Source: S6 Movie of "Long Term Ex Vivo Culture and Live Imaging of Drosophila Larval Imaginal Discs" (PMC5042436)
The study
The authors test a culture medium with a high insulin concentration for keeping dissected Drosophila larval imaginal discs developing outside the animal, and use it to film cell behaviour in wing, antennal and eye discs.

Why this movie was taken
It follows the retinal basal glia, a group of glia of the eye disc that express the pan-glial marker Repo and include carpet, surface and wrapping types. A mid-third-instar repo-RFP.nls (repo-nRFP) eye-antennal disc, embedded in low-gelling agarose, was cultured and imaged by confocal microscopy at 25°C. Nuclear RFP, displayed in green, marks the glial nuclei; the two large nuclei are the carpet glia. Single panel; Z-stacks were recorded over 11.5 h, with 70 frames, so about 10 min apart (interval inferred). The printed clock is hr:min:sec. Scale bar 30 µm. The disc axes are not labelled in the frames.

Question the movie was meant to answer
How do the number and positions of the glial nuclei change over time in the cultured eye disc, and do individual nuclei behave alike?

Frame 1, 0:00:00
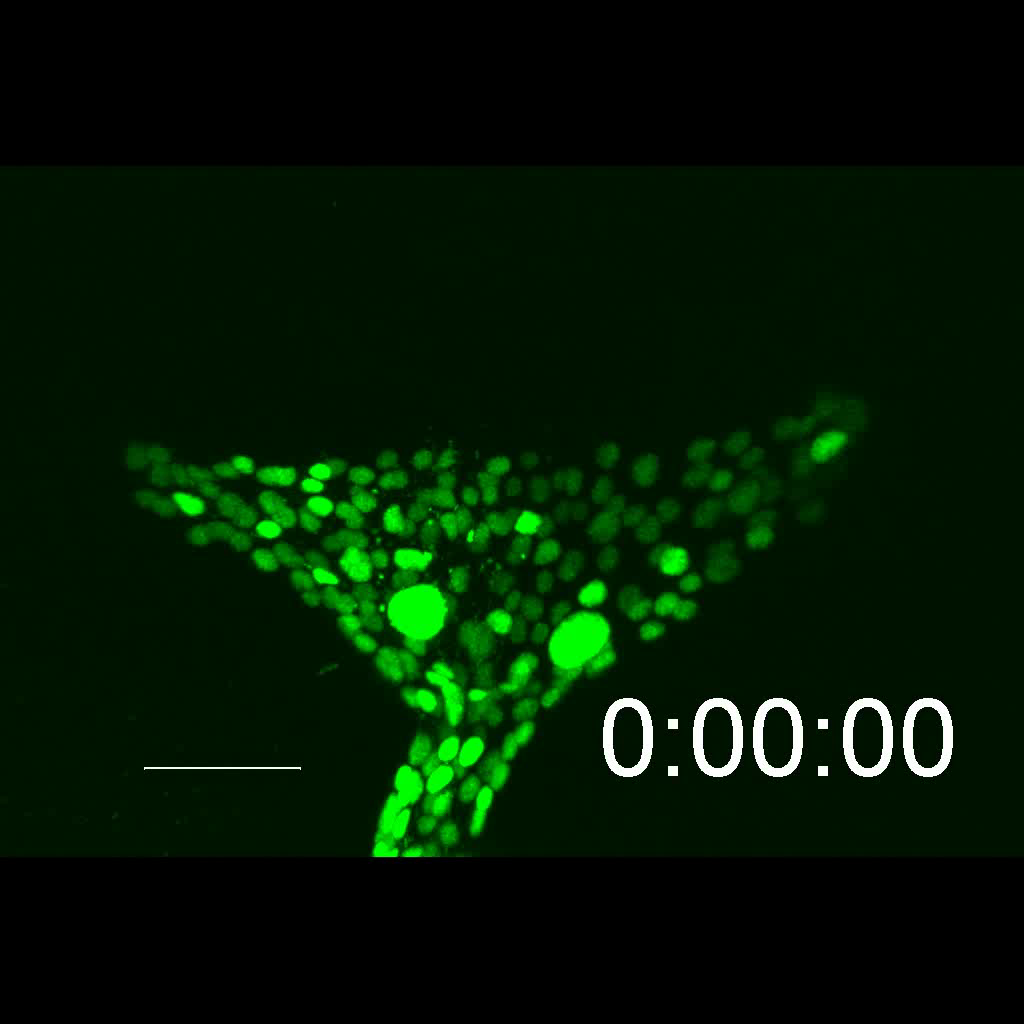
The retinal basal glia have already colonised this eye disc, spreading as a fan from the optic stalk, where elongated nuclei lie packed along the stalk's length, into a broad field ending in a fairly even front. That front is probably the anterior limit, since glia are known to enter from the stalk and to lag behind the front of differentiating photoreceptors.

The two carpet glia stand out by their nuclei, about 11 µm across against 4–5 µm for their neighbours. These cells are known to be polyploid, each spreading a sheet over half of the disc [PMC7595039]. From other work, surface glia are the small glia that migrate and divide; some respond to photoreceptor FGF and become non-dividing wrapping glia, which extend membrane along axons toward the brain. Surface glia were first placed only beneath the carpet sheets, but later work finds them on both faces, converting only on the axon side [PMC7595039]. The small nuclei here cannot be assigned to either type, because RFP.nls shows neither membranes nor axons.

Well over a hundred small nuclei are present, with uneven RFP that may reflect reporter level, depth or nuclear compaction. Scattered specks near the centre could be fragments of dead glia, but one frame cannot tell. The culture will test whether glia keep dividing and moving, and whether carpet nuclei behave differently from the small ones.

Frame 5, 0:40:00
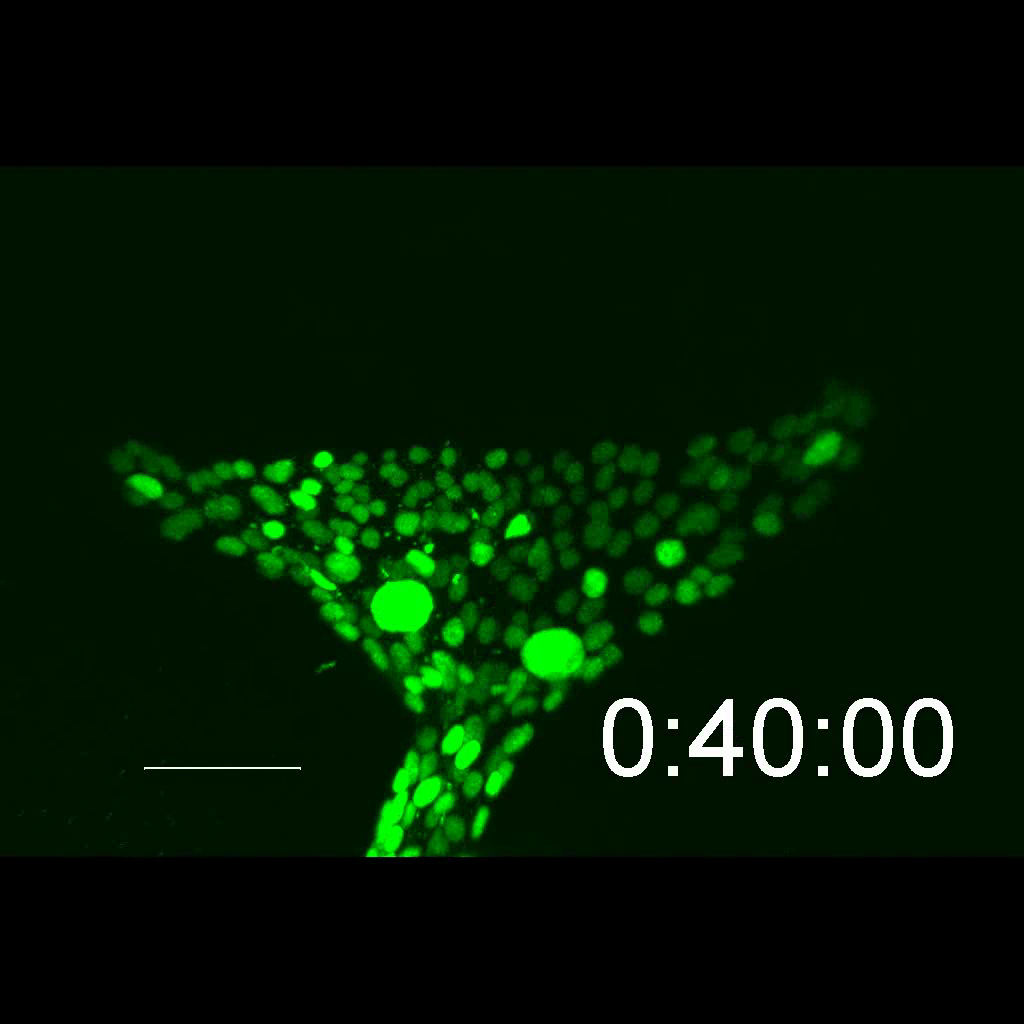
The glia are moving individually while the fan as a whole holds its shape. One small nucleus passes between the two carpet nuclei toward the front, covering about 13 µm in 40 min. A bright nucleus on one flank shifts about 9 µm outward with its neighbours, while others barely move and one in the stalk slips about 3 µm brainward. Differing directions and speeds rule out simple drift of the disc. Migrating surface glia could account for the forward and outward movers, though nuclei can also shift within stationary cells.

The carpet nuclei also move, but not together. One travels about 6 µm toward the stalk and turns within the first 20 min, then nearly stops; the other moves about 3 µm away from the midline, mostly later. Motor-driven repositioning within each large cell is a likely cause.

The front has not clearly advanced, and I see no unambiguous division. The specks persist and shift, so their origin remains open.

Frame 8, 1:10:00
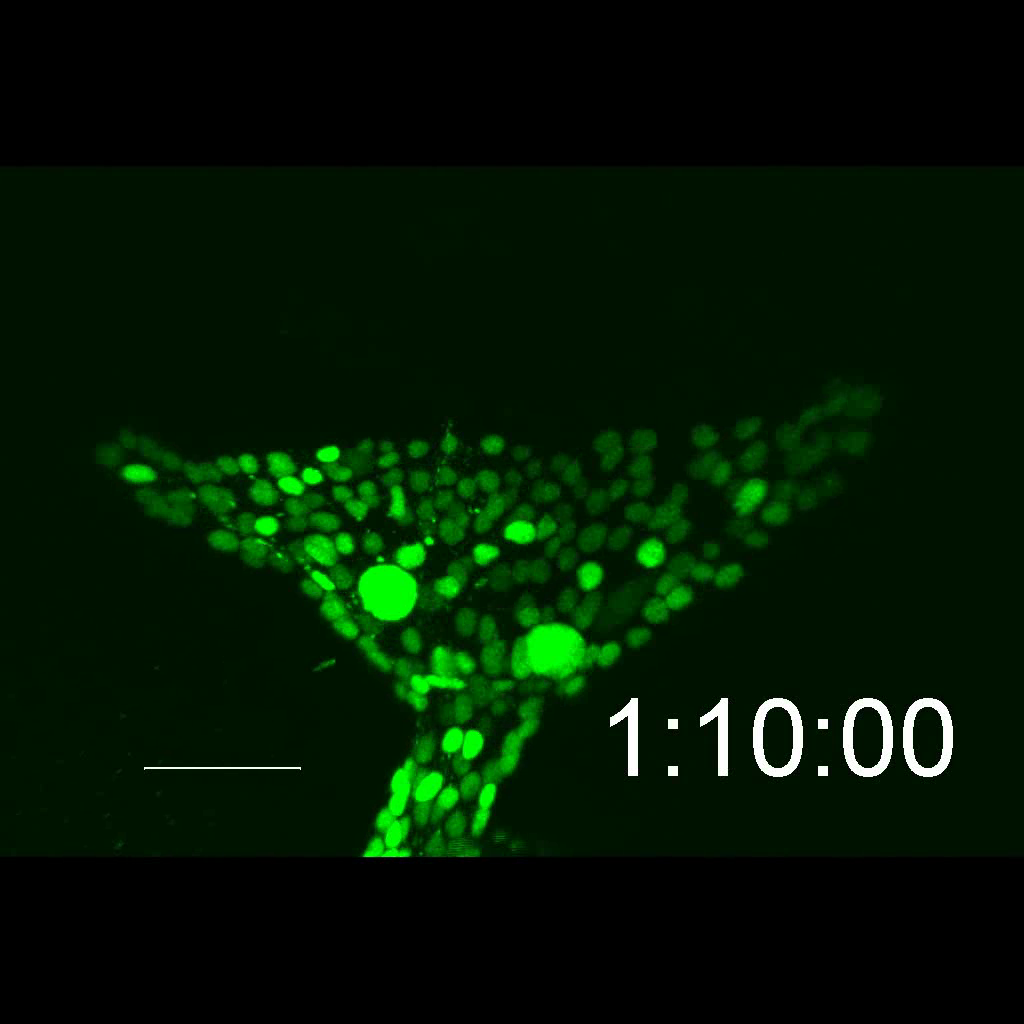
A small glial cell on the flank nearer the clock divides while others make long, directed moves. Its nucleus gives way at 0:50–1:00 to a broad, faint RFP patch, as expected when the nuclear envelope opens and releases RFP.nls into the cell; by 1:10 two small compact nuclei lie about 8 µm apart. A second large, faint patch appears at 1:10 beside the carpet nucleus on that side, so another cell has probably entered mitosis, though it has no daughters yet.

The fastest traveller is a bright nucleus on the same flank: it moves about 16 µm inward from near the tip toward the fan's centre, slowly for 10 min, then at roughly 0.6 µm/min. Because its neighbours do not follow, this is probably a glial cell migrating, or its nucleus moving along a long process, so glial traffic is not only forward. Near the centre another nucleus goes from pointed to bent to oval with little net displacement, presumably squeezed between neighbouring cells and axons.

The carpet nuclei remain uncoordinated: one moves about 4 µm forward and away from the midline, while the other is nearly still. Most front nuclei edge forward by 1–3 µm, too little to call an advance.

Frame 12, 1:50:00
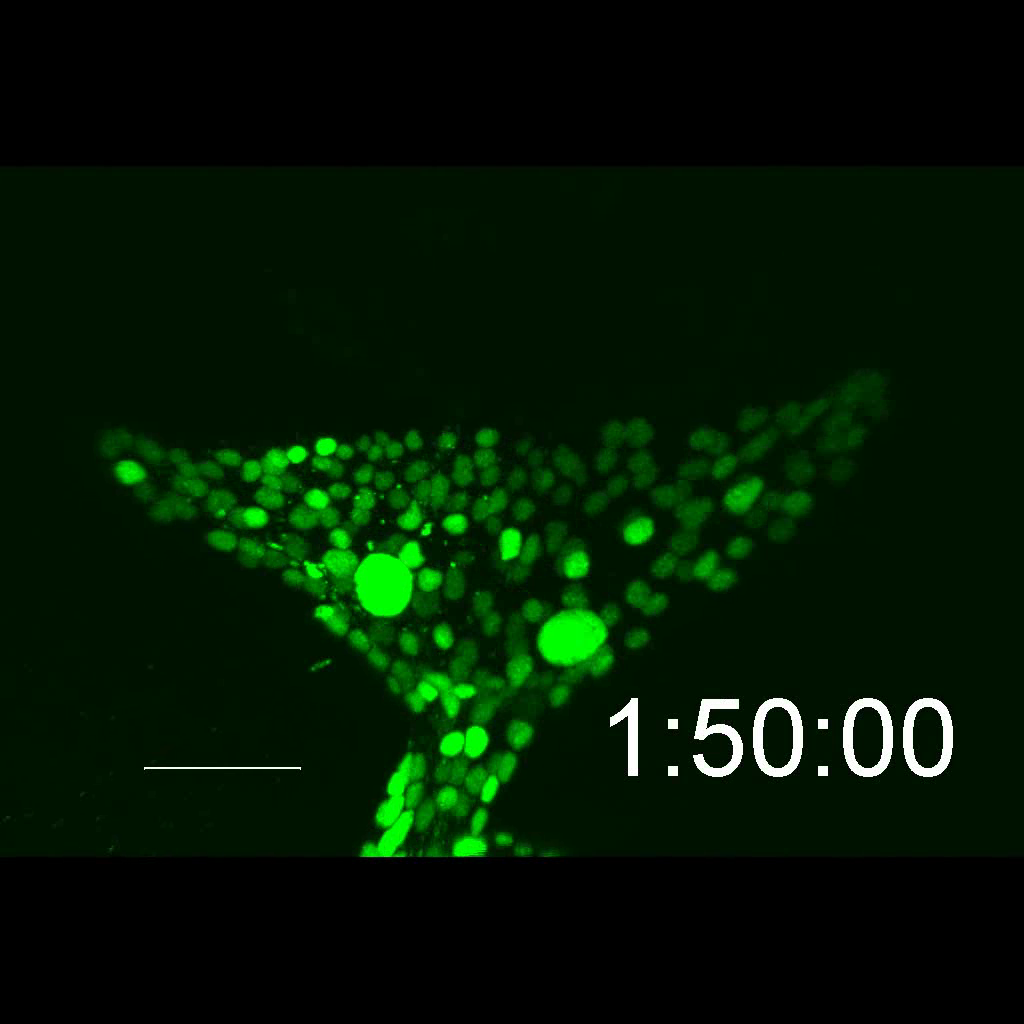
The glia are adding cells as well as moving. The faint RFP patch seen beside a carpet nucleus at 1:10 resolves by 1:20 into two small compact nuclei about 8 µm apart, one at either end of its fading remnant, with RFP.nls re-entering the daughters as their envelopes reform. A fainter patch opens at 1:40 near the stalk edge on the same side; it may be a further mitosis, but it shows no daughters yet.

Migration remains cell by cell. Two bright neighbours just behind the front part after 1:20: one moves about 4–5 µm forward, the other about 3–5 µm back and sideways. A nucleus between the carpet nuclei travels about 8 µm forward and across the fan, while its neighbour bends into a kidney shape, then straightens nearly in place. Nuclei at the stalk's mouth also bend and rearrange, presumably squeezed through crowded tissue, yet a bright pair within the stalk hardly moves.

One carpet nucleus shifts about 4 µm forward and outward; the other moves under 2 µm. The front gains only 1–2 µm, so internal reshuffling still dominates.

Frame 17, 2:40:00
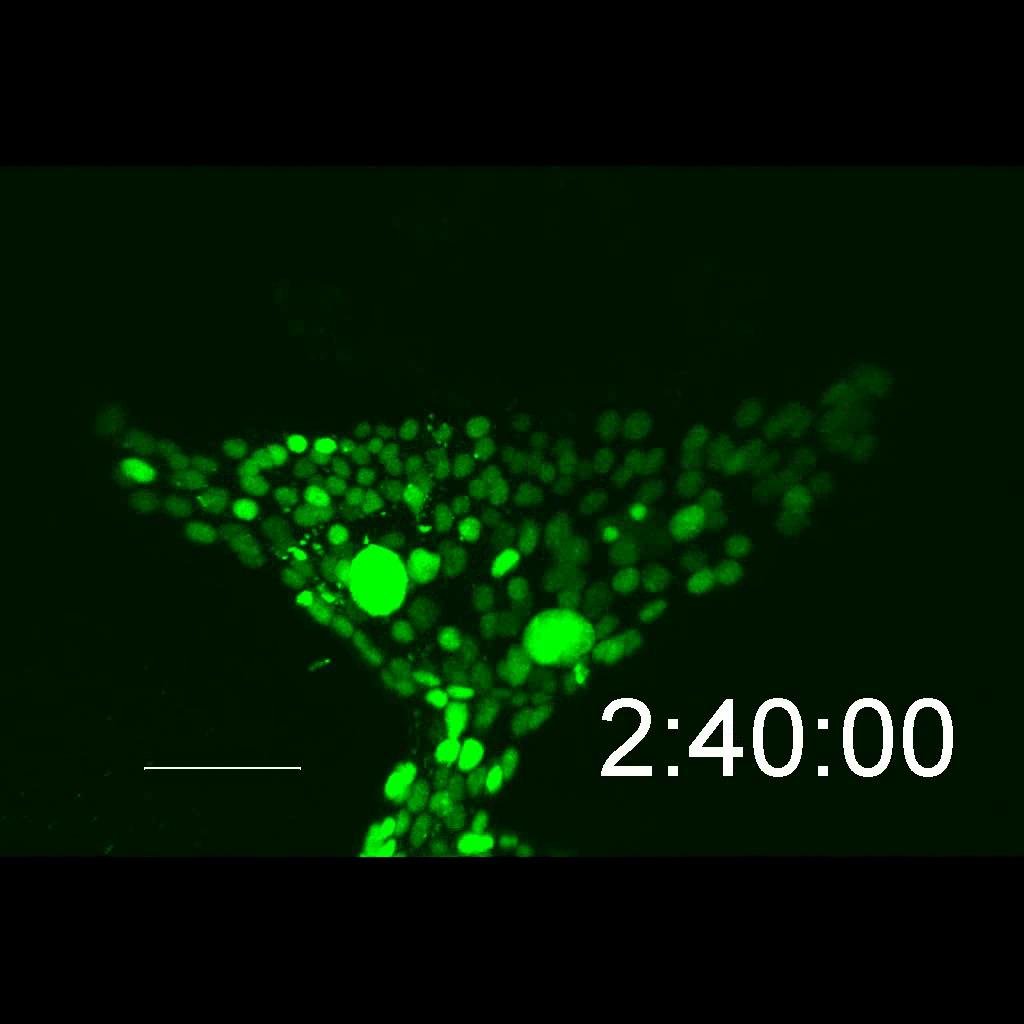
Two glial cells in the half of the fan nearer the clock enter mitosis almost together. The bright nucleus of one contracts by 2:20, gives way to a broad, faint RFP patch at 2:30, and by 2:40 two compact nuclei sit about 7 µm apart with haze around them, as expected of envelope breakdown followed by re-import of RFP.nls. A bright neighbour nearer the midline, after moving about 5 µm forward, also dissolves into a faint patch by 2:30; its daughters are not yet clear. Both lie well behind the front, so the population grows from within, not only by entry from the stalk. In other work surface glia are the only retinal basal glia that divide [PMC7595039], so these are probably surface glia.

The carpet nuclei stay intact; one moves about 3 µm toward the midline, the other about 1 µm. At the stalk's mouth, a nucleus stretches and slips about 4 µm brainward. Beside one carpet nucleus, a small nucleus becomes bright and compact from about 2:10 and then ragged, possibly a dying glial cell. The front creeps forward by a further 1–2 µm.

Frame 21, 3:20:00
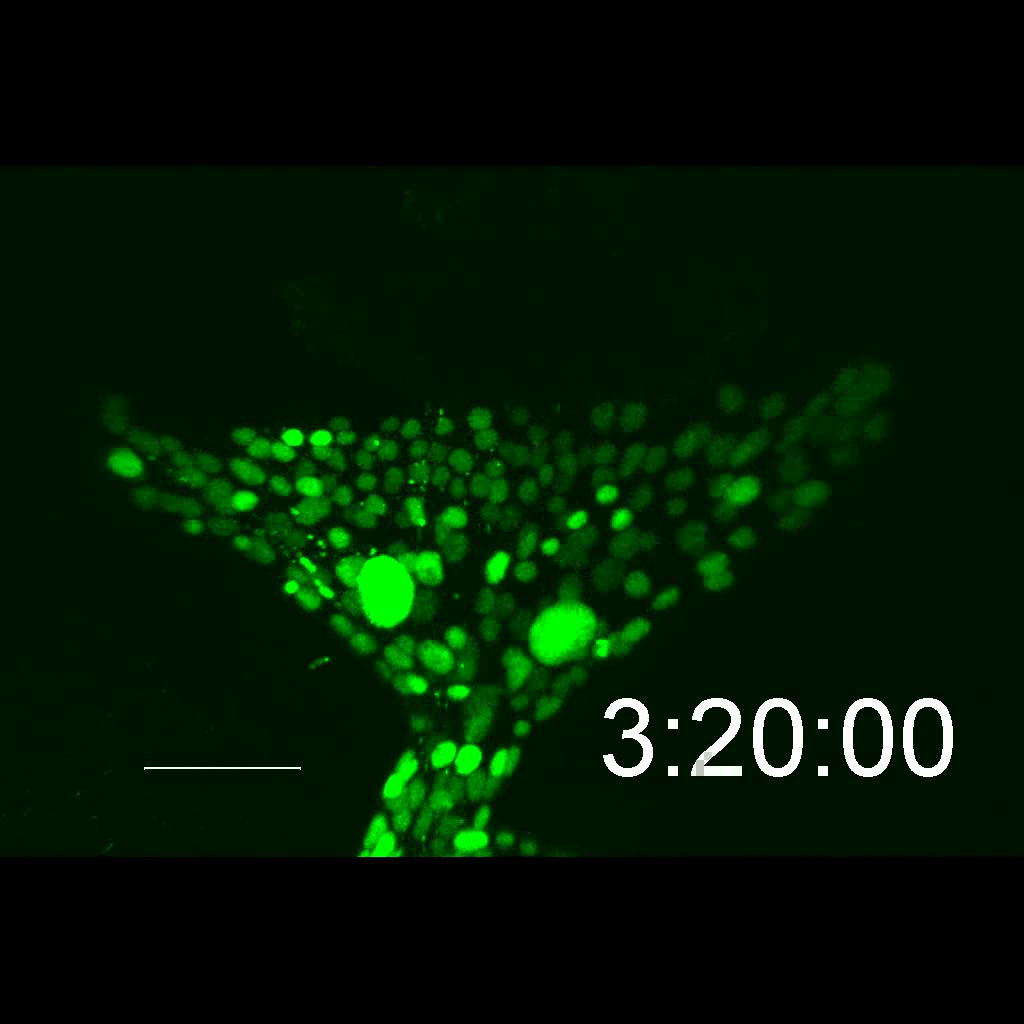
The glial population grows in both halves of the fan. In the half nearer the clock, the cell whose nucleus dissolved by 2:30 yields two compact nuclei about 5 µm apart at 2:50. On the opposite flank, another nucleus spreads into a faint patch at 3:00–3:10 and two bright compact nuclei lie about 10 µm apart by 3:20. A similar patch at the stalk edge leaves one clear compact nucleus, so that division is only probable.

Neither pair in the half nearer the clock simply drifts apart. The new daughters draw closer, turn, then separate to about 7 µm; the earlier daughters enlarge and swivel, one moving about 7–8 µm forward while its sister slips back. Daughters evidently begin moving independently within an hour, though spindle relaxation and neighbours could contribute.

At the stalk's mouth, the bright elongated nucleus leaves its place by 3:10, and a plump, fainter nucleus lies just discward by 3:20. It may have squeezed through the neck and rounded, and no compact daughters argue for mitosis there.

A bright flank nucleus travels about 11 µm outward by 3:00, then stops. The carpet nuclei shift only 1–2.5 µm and remain undivided. The ragged body skirts one carpet nucleus and stays compact, consistent with a corpse being carried or engulfed, but unproven.

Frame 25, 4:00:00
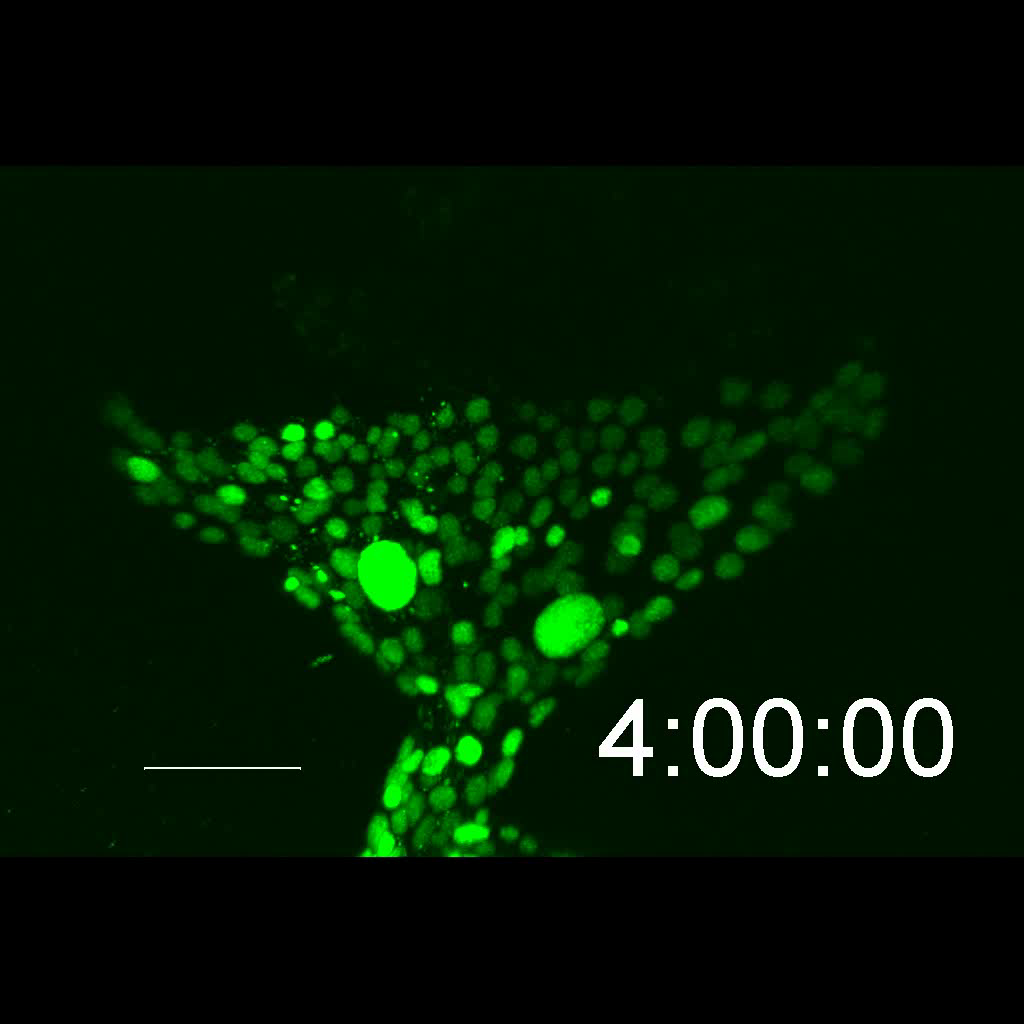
The daughters of the recent divisions are joining the glial traffic, each along its own route. Of the four compact nuclei in the half-fan nearer the clock, one travels about 6 µm toward the midline, two shift about 5 µm, one of them back toward the stalk, and the fourth barely moves. They remain small and bright, and none divides again.

A flank nucleus on that side shows how bursts may work: it stretches while nearly still until 3:40, then runs about 8–9 µm inward in 20 min and becomes plumper. The cell probably extends first, then pulls its nucleus along.

At the stalk's mouth, a second bright body joins a transverse, elongated nucleus from 3:40. It could be the nucleus that left this spot earlier slipping back, or an arriving neighbour.

The carpet nuclei stay undivided, moving about 3 and 2 µm forward. The ragged body slides about 5 µm off the carpet nucleus without breaking up, so any corpse is being transported rather than visibly degraded. No new division is clear, yet the front still edges forward by 1–1.5 µm, so its progress does not depend on a cell dividing at that moment.

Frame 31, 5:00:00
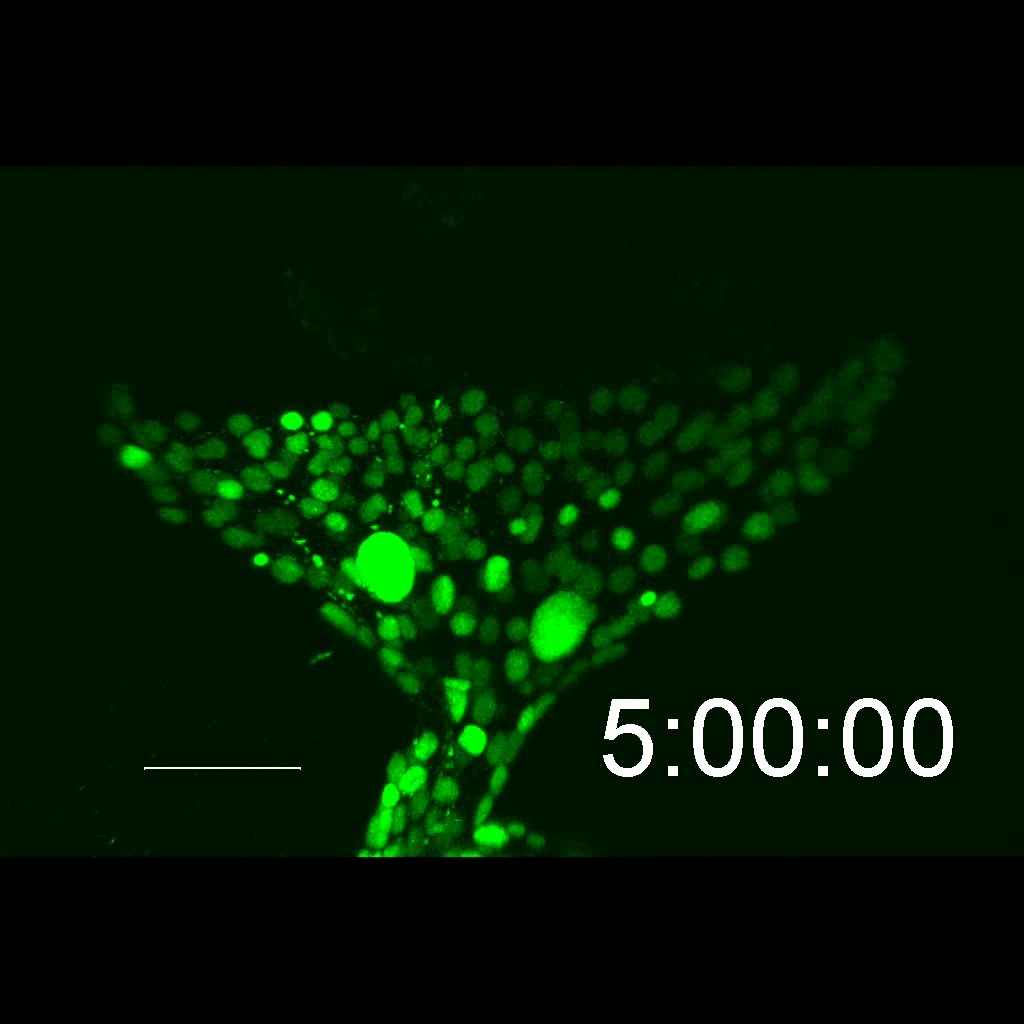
The glia are redistributing along the fan, with no clear new division. In its centre, two bright nuclei that lay together until about 4:30 part to roughly 10 µm: one runs about 7 µm toward the stalk in 30 min, while its partner stays put. A daughter nearby advances about 5 µm, so neighbours still choose different routes, and pausing before a run recurs.

On the flank nearer the clock, marginal nuclei shift about 2 µm outward, while thin nuclei along the stalk edge slide up to 7 µm brainward. Directed migration along the margin could do this, but tissue stretching would contribute too.

At the stalk's mouth, the paired bodies separate to about 6 µm by 4:30, then overlap again, as expected of distinct nuclei passing in crowded tissue.

One carpet nucleus turns upright and shifts about 2 µm; the other moves similarly little. The suspected corpse travels another 7–8 µm outward yet stays intact and is now smoothly oval, so a compact living nucleus is equally plausible.

